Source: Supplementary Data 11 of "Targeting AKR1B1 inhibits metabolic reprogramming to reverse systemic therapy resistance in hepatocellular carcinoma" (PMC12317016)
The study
The authors grow human hepatocellular carcinoma cells (Huh-7) for months in rising doses of lenvatinib or sorafenib to obtain drug-resistant lines, and compare the metabolism of these lines with that of the parental cells.

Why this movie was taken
It follows uptake of free fatty acids (FFA) in live cultured cells, using a fluorescent FFA tracer and high-content fluorescence imaging. Three panels side by side, labelled in the frames: left, Huh-7 P (parental); middle, Huh-7 LR (lenvatinib-resistant); right, Huh-7 SR (sorafenib-resistant). Blue is presumably a nuclear stain and green presumably the FFA tracer; the text available does not state the colours. A clock in hours and minutes is printed in each panel; readings of 0 h 0 min and 0 h 15 min are seen. The first usable frame reads 0 h 15 min and the last 0 h 0 min, so the file may loop back to the start; total duration is not stated. Scale bar 50 µm.

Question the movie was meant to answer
How does the FFA tracer signal change over time in each of the three cell lines, and do the lines differ?

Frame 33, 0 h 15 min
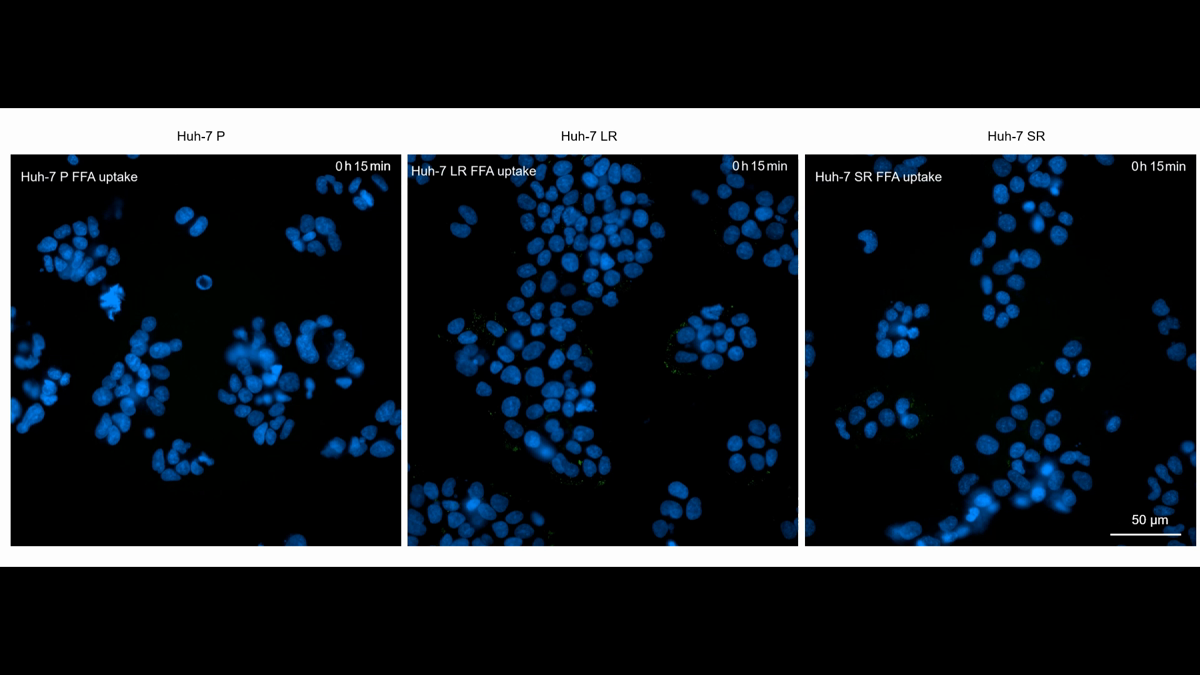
Huh-7 hepatocellular carcinoma cells grow here as cohesive epithelial islands, and the movie asks how quickly parental, lenvatinib-resistant and sorafenib-resistant cells take up fatty acid. Fatty acids enter the plasma membrane and flip across it, probably helped by CD36. Acyl-CoA synthetases, including FATP proteins that sit mainly on internal membranes, then trap them as acyl-CoA (PMC3467455), which goes to membrane lipids, to triglyceride in lipid droplets, or to mitochondria for oxidation. Tracer signal therefore reports net entry plus retention, not how the fat is used.

At 15 min uptake is barely detectable. The nuclei, presumably DNA-stained, dominate, while the tracer appears only as sparse, faint puncta in the cytoplasm around LR nuclei, mostly at island margins, and fewer in SR; parental cells show almost none. The puncta could be early lipid droplets, endosomes or tracer aggregates stuck to the surface. Their position at the margins may mean that edge cells are more exposed or simply have more spread cytoplasm. The LR field also holds roughly 1.5 times as many nuclei as the others, but its tracer is already several times higher, so cell number alone does not explain this small lead.

Most nuclei are oval and intact. One parental cell has bright, ragged, condensed chromatin, probably mitotic, and another a chromatin ring, either a mitotic rosette seen end-on or early apoptosis.

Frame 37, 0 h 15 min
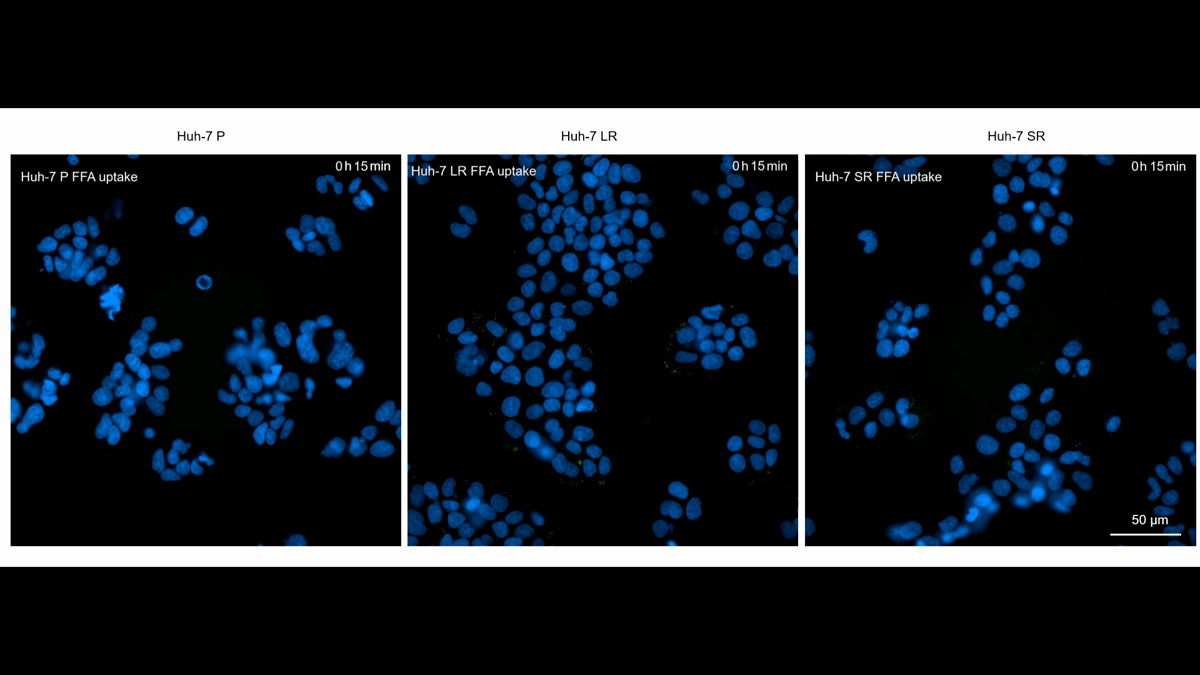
The cells did not visibly change, because the clock still reads 0 h 15 min and every nucleus and tracer punctum keeps its place. This is the same recorded time point held on screen, so the steady signal says nothing about whether uptake has slowed or saturated, or whether the puncta move.

In the small lenvatinib-resistant island, the tracer puncta form a loose arc just outside the nuclei along one side, with few among the crowded central nuclei. That fits tracer in, or stuck to, the thin peripheral cytoplasm of edge cells. Early endosomes, small lipid droplets or surface aggregates would all look like this. Small droplets would mean that some fatty acid is already being esterified, but without a droplet or membrane marker this remains a guess. A later time point should help: internalised, stored lipid would probably brighten and gather around the nuclei, whereas surface aggregates would stay peripheral.

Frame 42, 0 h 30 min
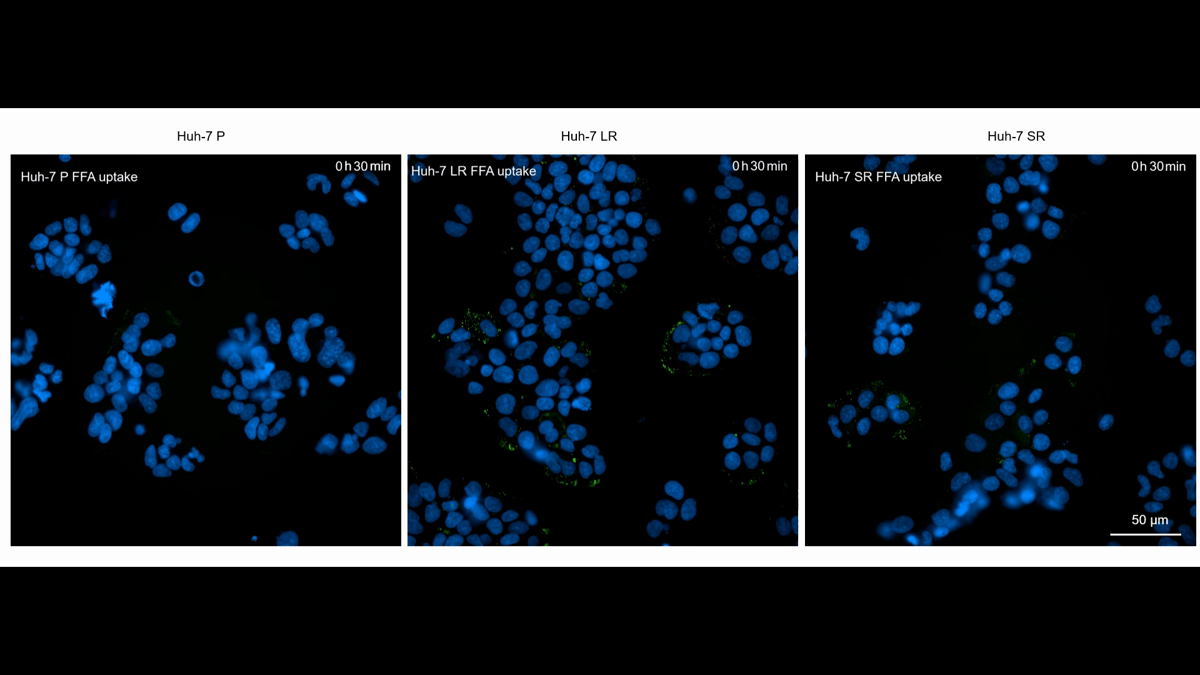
Net fatty acid accumulation has become visible in all three lines over these 15 minutes, but at very different levels. Lenvatinib-resistant cells gain the most tracer, with brighter and more numerous puncta around their island edges. Sorafenib-resistant cells follow, while parental cells show only a faint trace in the cytoplasm beyond the nuclei at one end of an island. The small LR island clearly outshines parental islands with similar numbers of nuclei, which again rules out cell number as the sole cause of the lead. Faster entry, stronger acyl-CoA trapping or slower oxidation could each produce it.

Uptake is uneven within each line: crowded LR centres and a compact SR island stay nearly dark, perhaps because packed cells expose less membrane. The puncta grow beside cells rather than on bare substrate, favouring cell-associated tracer, though surface binding remains possible.

The ragged parental chromatin and the ring keep their form, which slightly weakens the mitotic reading; arrest or death is possible.

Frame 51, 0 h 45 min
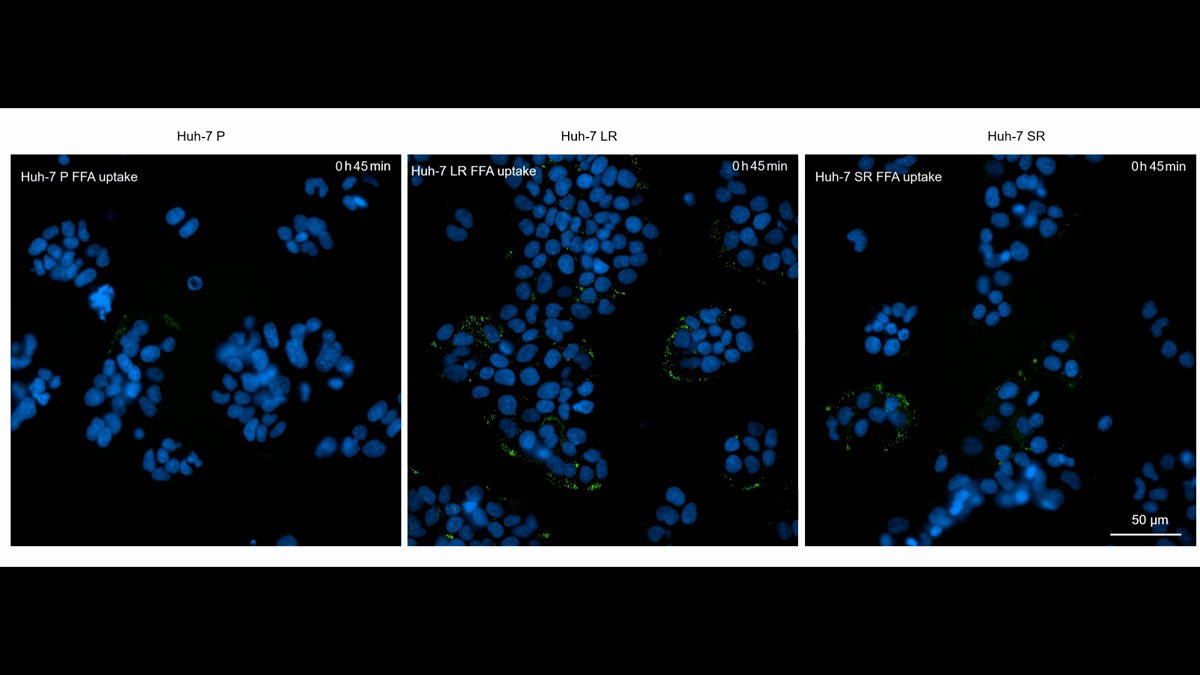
Fatty acid accumulation continues in all three lines, with the sharpest gain in one small sorafenib-resistant island, which now rivals the brightest lenvatinib-resistant islands. The resistant lines therefore overlap, and differences between islands are as large as those between LR and SR. LR cells brighten along most island edges and gain an arc of puncta beside a nucleus inside the lower part of the large island. Parental cells accumulate later and less: the same island end now shows distinct puncta.

In the bright SR island, puncta sit close to the nuclei as well as at the rim, and the neighbouring larger island has a faint cytoplasmic haze. This favours internalised tracer, probably in endosomes or growing lipid droplets, with the haze perhaps in ER membranes, over surface aggregates alone.

The compact SR island loosens slightly yet stays dark, so crowding may not fully explain its low uptake. In mounded, out-of-focus cells, puncta could be missed. The ragged parental chromatin still shows no division.

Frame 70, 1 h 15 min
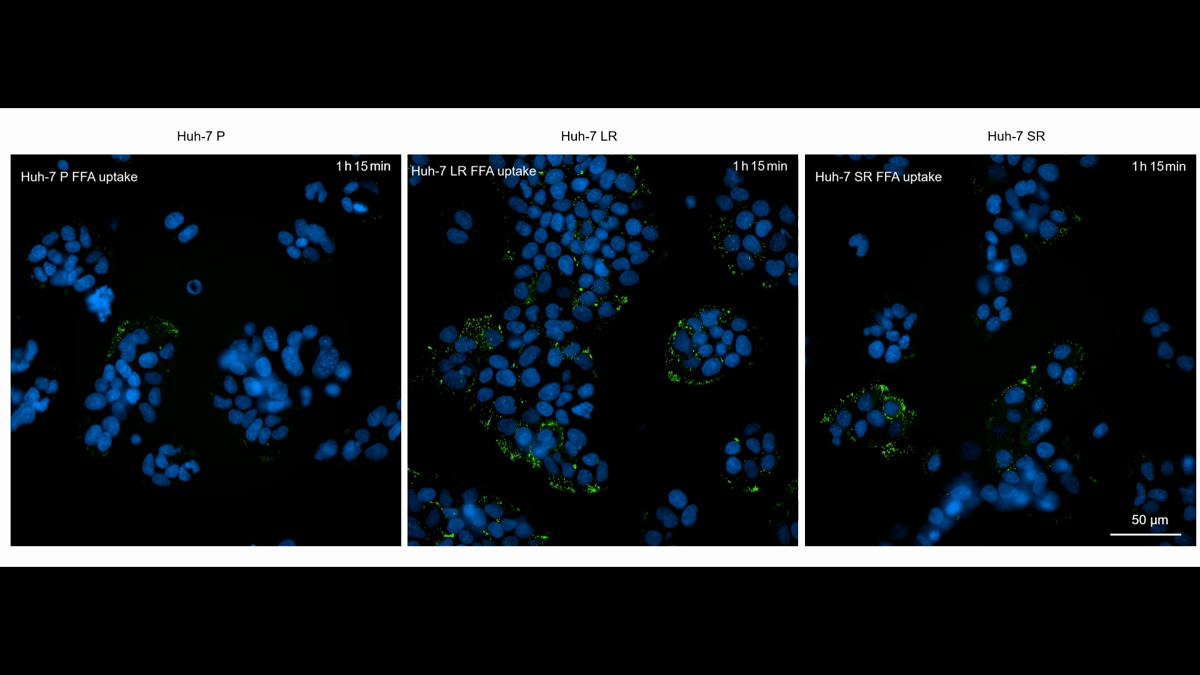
Fatty acid accumulation continues in all three lines at both the 1 h and 1 h 15 min readings with no obvious plateau, so entry and trapping still outpace loss of tracer. Parental cells are delayed rather than unable to take it up. The arc at one island end brightens clearly by 1 h, and faint puncta then appear at other parental island edges, still well below the brightest resistant islands.

Lenvatinib-resistant cells now show puncta between nuclei within the large island as well as along its rim. Interior cells therefore also acquire tracer, only later, which fits limited access or slower uptake in crowded cells. Sorafenib-resistant cells remain patchy: the bright island intensifies and its larger neighbour gains puncta near nuclei, while the compact island stays almost dark.

Discrete puncta increasing in number and brightness suggest tracer concentrating in endosomes or small lipid droplets. Most stay peripheral, however, so the perinuclear gathering expected of stored lipid is only partial.

The ragged parental chromatin has not divided after an hour, making arrest or death more likely than normal mitosis.

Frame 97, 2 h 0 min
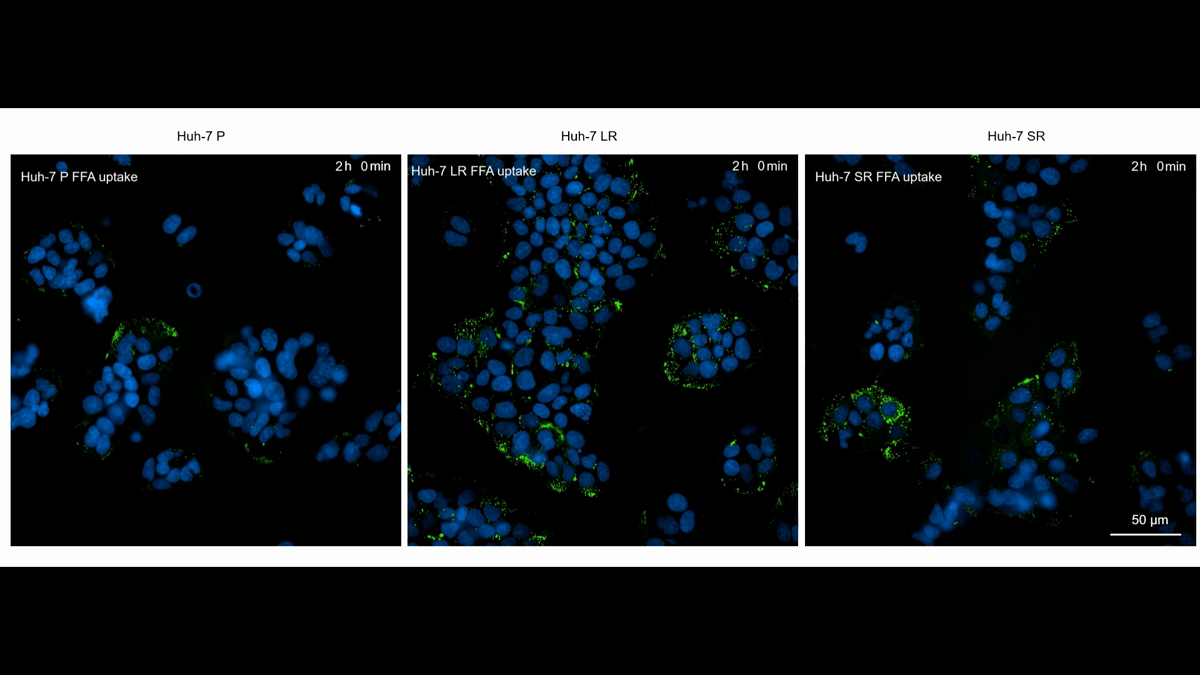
Fatty acid accumulation continues in all three lines, and storage-like organisation now emerges in the strongest accumulators. In the bright sorafenib-resistant island, puncta gather into a dense collar around one nucleus, already forming at 1 h 15 min and much brighter by 1 h 30 min, then changing little. This supports internalised tracer, probably in lipid droplets or perinuclear endosomes; the slower gain may mean that entry and loss are approaching balance in those cells.

The larger SR neighbour gains discrete puncta within its hazy cytoplasm, consistent with membrane-associated tracer being packaged into droplets, though without a droplet marker this is a guess. The compact SR island acquires one bright punctum and a few faint ones, so its cells are not wholly excluded from uptake.

Lenvatinib-resistant cells add puncta along rims and between nuclei, including in the small island. Parental cells show sparse puncta around more island edges, but still trail most resistant islands after two hours.

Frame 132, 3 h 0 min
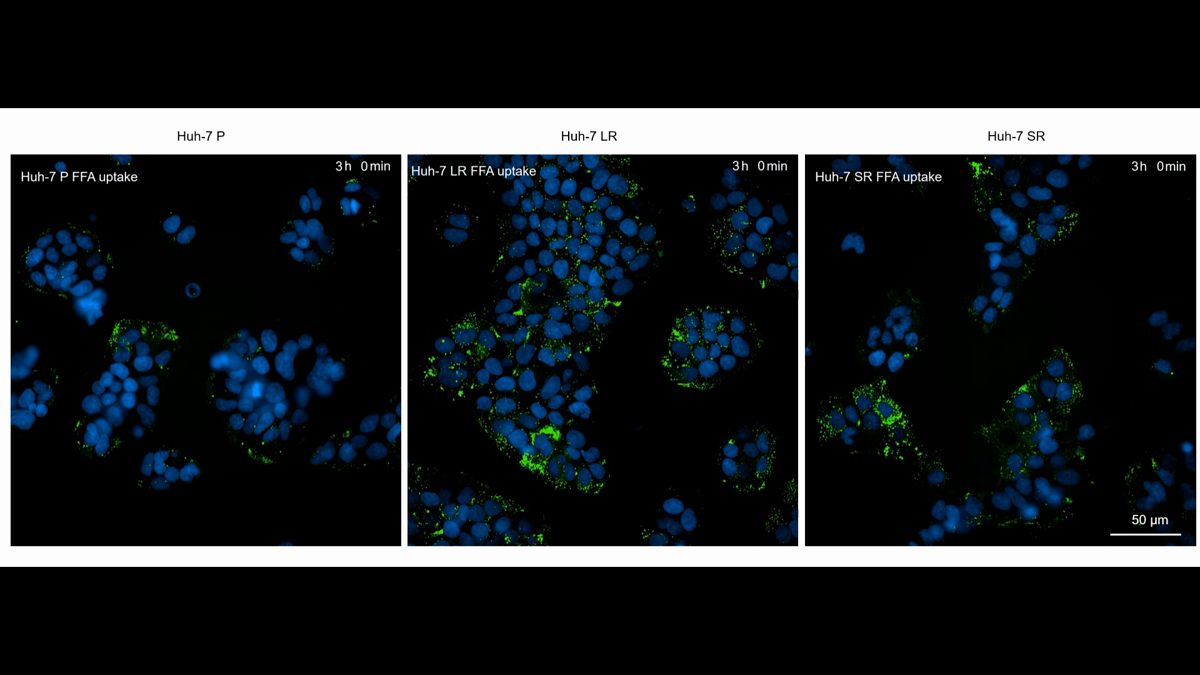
Net fatty acid accumulation continues in all three lines through the third hour, and more of the tracer now lies deep in the cytoplasm. In the lower part of the large lenvatinib-resistant island, an arc of puncta thickens and nearly encircles a pair of overlapping nuclei by 2 h 45 min; by 3 h the link thins, leaving a dense arc on one side and a dense clump on the other. In the sorafenib-resistant island the earlier collar becomes lopsided, heaviest on one side of its nucleus. Clustering and rearrangement favour mobile internal compartments, probably lipid droplets or endosomes, over fixed surface aggregates, although changing cell shape could contribute.

Sorafenib-resistant cells of the bright island show puncta trailing toward a neighbouring cell from about 2 h 30 min, suggesting spreading cytoplasm. Their larger neighbour also fills with puncta, while the compact island gains little. Parental cells still gain, but remain behind most resistant islands.

A parental cell enters what looks like mitosis: within a crowded island one nucleus rounds up by 2 h 30 min and condenses into a compact, plate-like block by 2 h 45 min, while it holds little visible tracer. The isolated parental chromatin ring has persisted for nearly three hours, making a dying cell or remnant likelier than a mitotic rosette.

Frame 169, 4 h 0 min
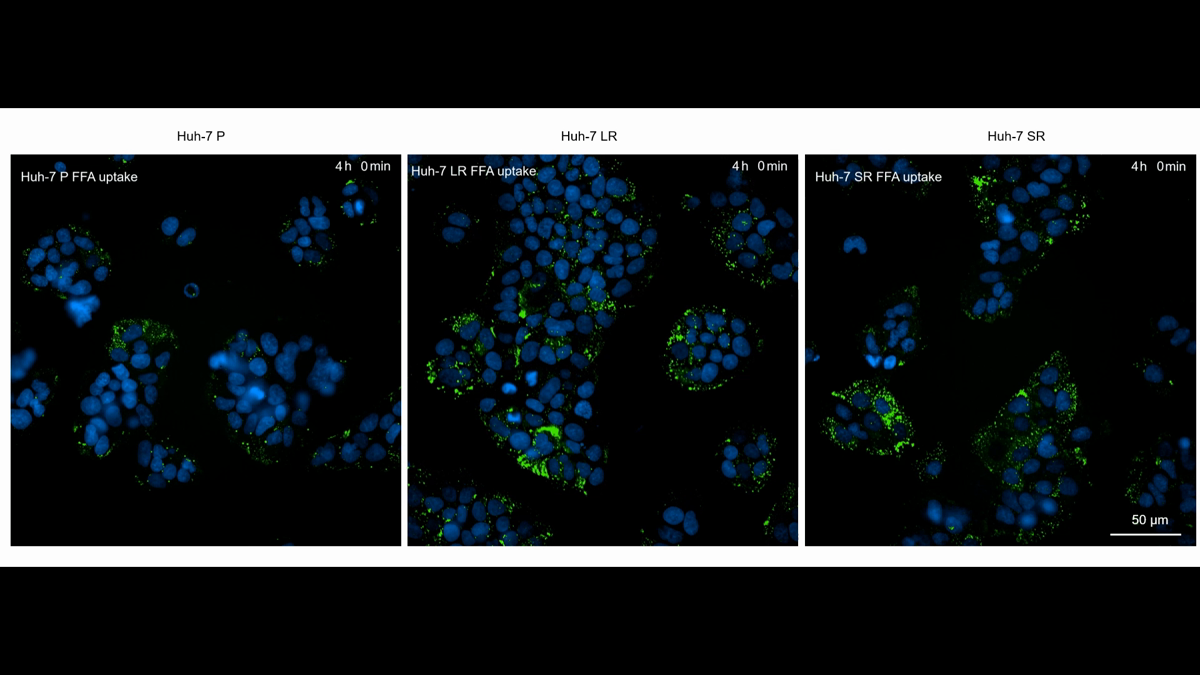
Fatty acid accumulation is slowing in the brightest cells while weaker ones catch up, so resistant islands become more alike. The bright sorafenib-resistant island gains only about a seventh over this hour, and its collar stays lopsided. The puncta that trailed toward a neighbouring cell withdraw by about 3 h 30 min as the island rounds up, so that spread was transient; moving with the cytoplasm again favours internalised tracer. Its larger neighbour gains about a third, filling with scattered puncta over a persistent haze, and even the compact island gains faint puncta. The lenvatinib-resistant arc and clump remain bright, suggesting retention near balance with loss. Parental cells still lag.

Chromatin condenses in several resistant cells. In the large LR island one nucleus condenses by 3 h 30 min, a second by 3 h 45 min and a third by 4 h; two nuclei at the edge of the compact SR island shrink and brighten, one by 3 h 45 min and the other by 4 h. The parental plate is meanwhile still undivided after more than an hour. These cells could be in mitosis or dying, perhaps from lipid load, dye or illumination; however, the compact SR island and the parental cell hold little tracer, so lipid overload is not an obvious cause.

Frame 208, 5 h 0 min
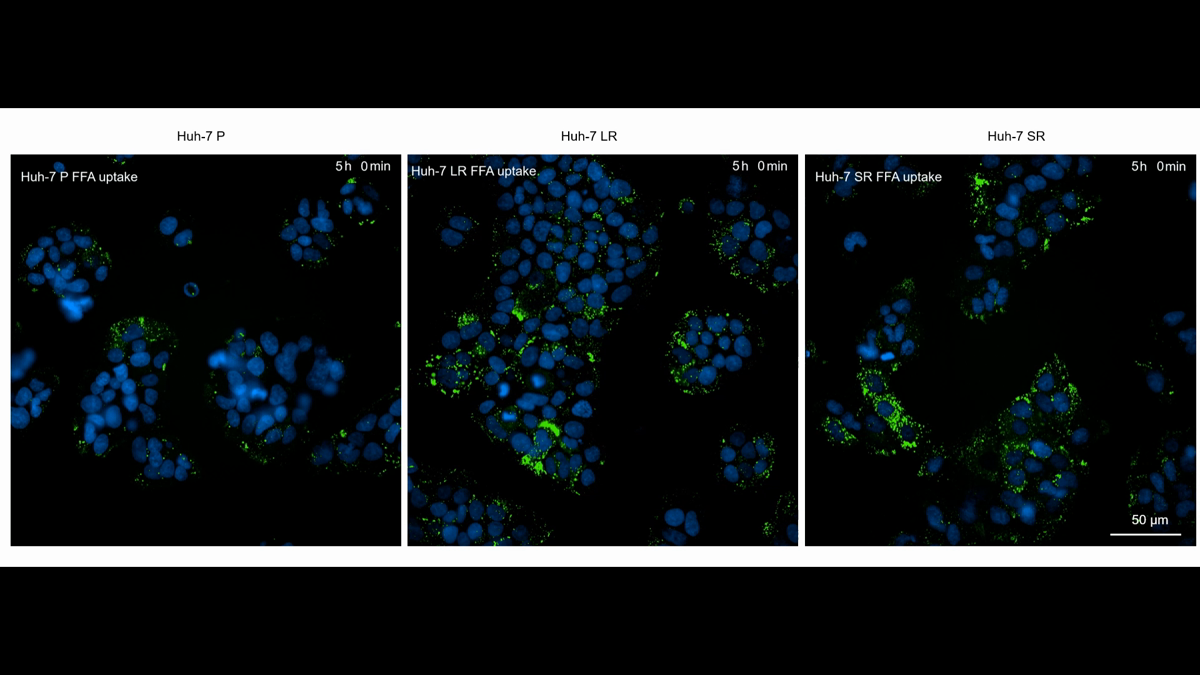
Fatty acid accumulation is near a plateau in parental and lenvatinib-resistant cells, so entry and loss of tracer probably now almost balance. Parental puncta stay sparse, and the LR arc and clump stay bright but do not grow. Sorafenib-resistant cells as a whole still gain, by about a sixth over the hour: the larger island shows brighter puncta along its free edge and between its nuclei, and the compact island keeps acquiring faint puncta.

The bright SR island also reorganises. From about 4 h 30 min its strongly labelled cells line up, and by 5 h they form a strand reaching toward the compact island. The darker space beside the strand is not empty: a cell with a faint nucleus and a thin rim of puncta lies there, so the island stays connected while its heavily loaded cells shift. The puncta travel with the cells, which again supports internal tracer.

One condensed nucleus at the compact SR island becomes a smooth bar by 4 h 45 min and turns by 5 h, resembling a metaphase plate seen edge-on. Mitosis is now likelier than death there, but no chromatid separation is visible. Its neighbour looks broader and blurred, without such a plate.

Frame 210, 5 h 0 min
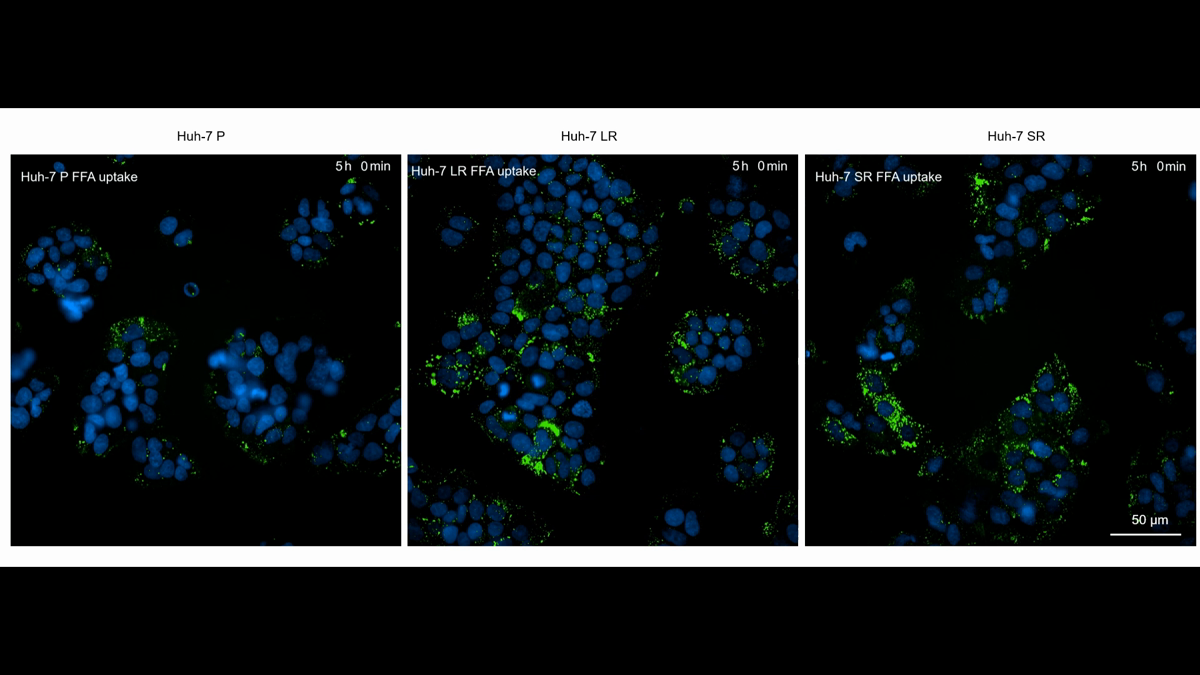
The cells did not visibly change: the clock stays at 5 h 0 min, and every nucleus and tracer punctum keeps its place. This is one recorded time point held on screen, so the steady signal adds no support for the proposed plateau in parental and lenvatinib-resistant cells, and the bar-shaped chromatin beside the compact sorafenib-resistant island cannot be judged as stalled.

The still does show that, in the small lenvatinib-resistant islands, most tracer remains in the outer cytoplasm, with single puncta between or overlapping inner nuclei. The overlapping puncta probably lie in cytoplasm above or below the nucleus. Five hours of accumulation have therefore not erased the edge bias, which fits lasting differences in access or uptake between edge and interior cells. One nucleus at the edge of the large lenvatinib-resistant island has coarse, mottled chromatin, but it has looked this way since the first time point, so it is a long-standing abnormal or stalled nucleus rather than a cell just entering prophase.

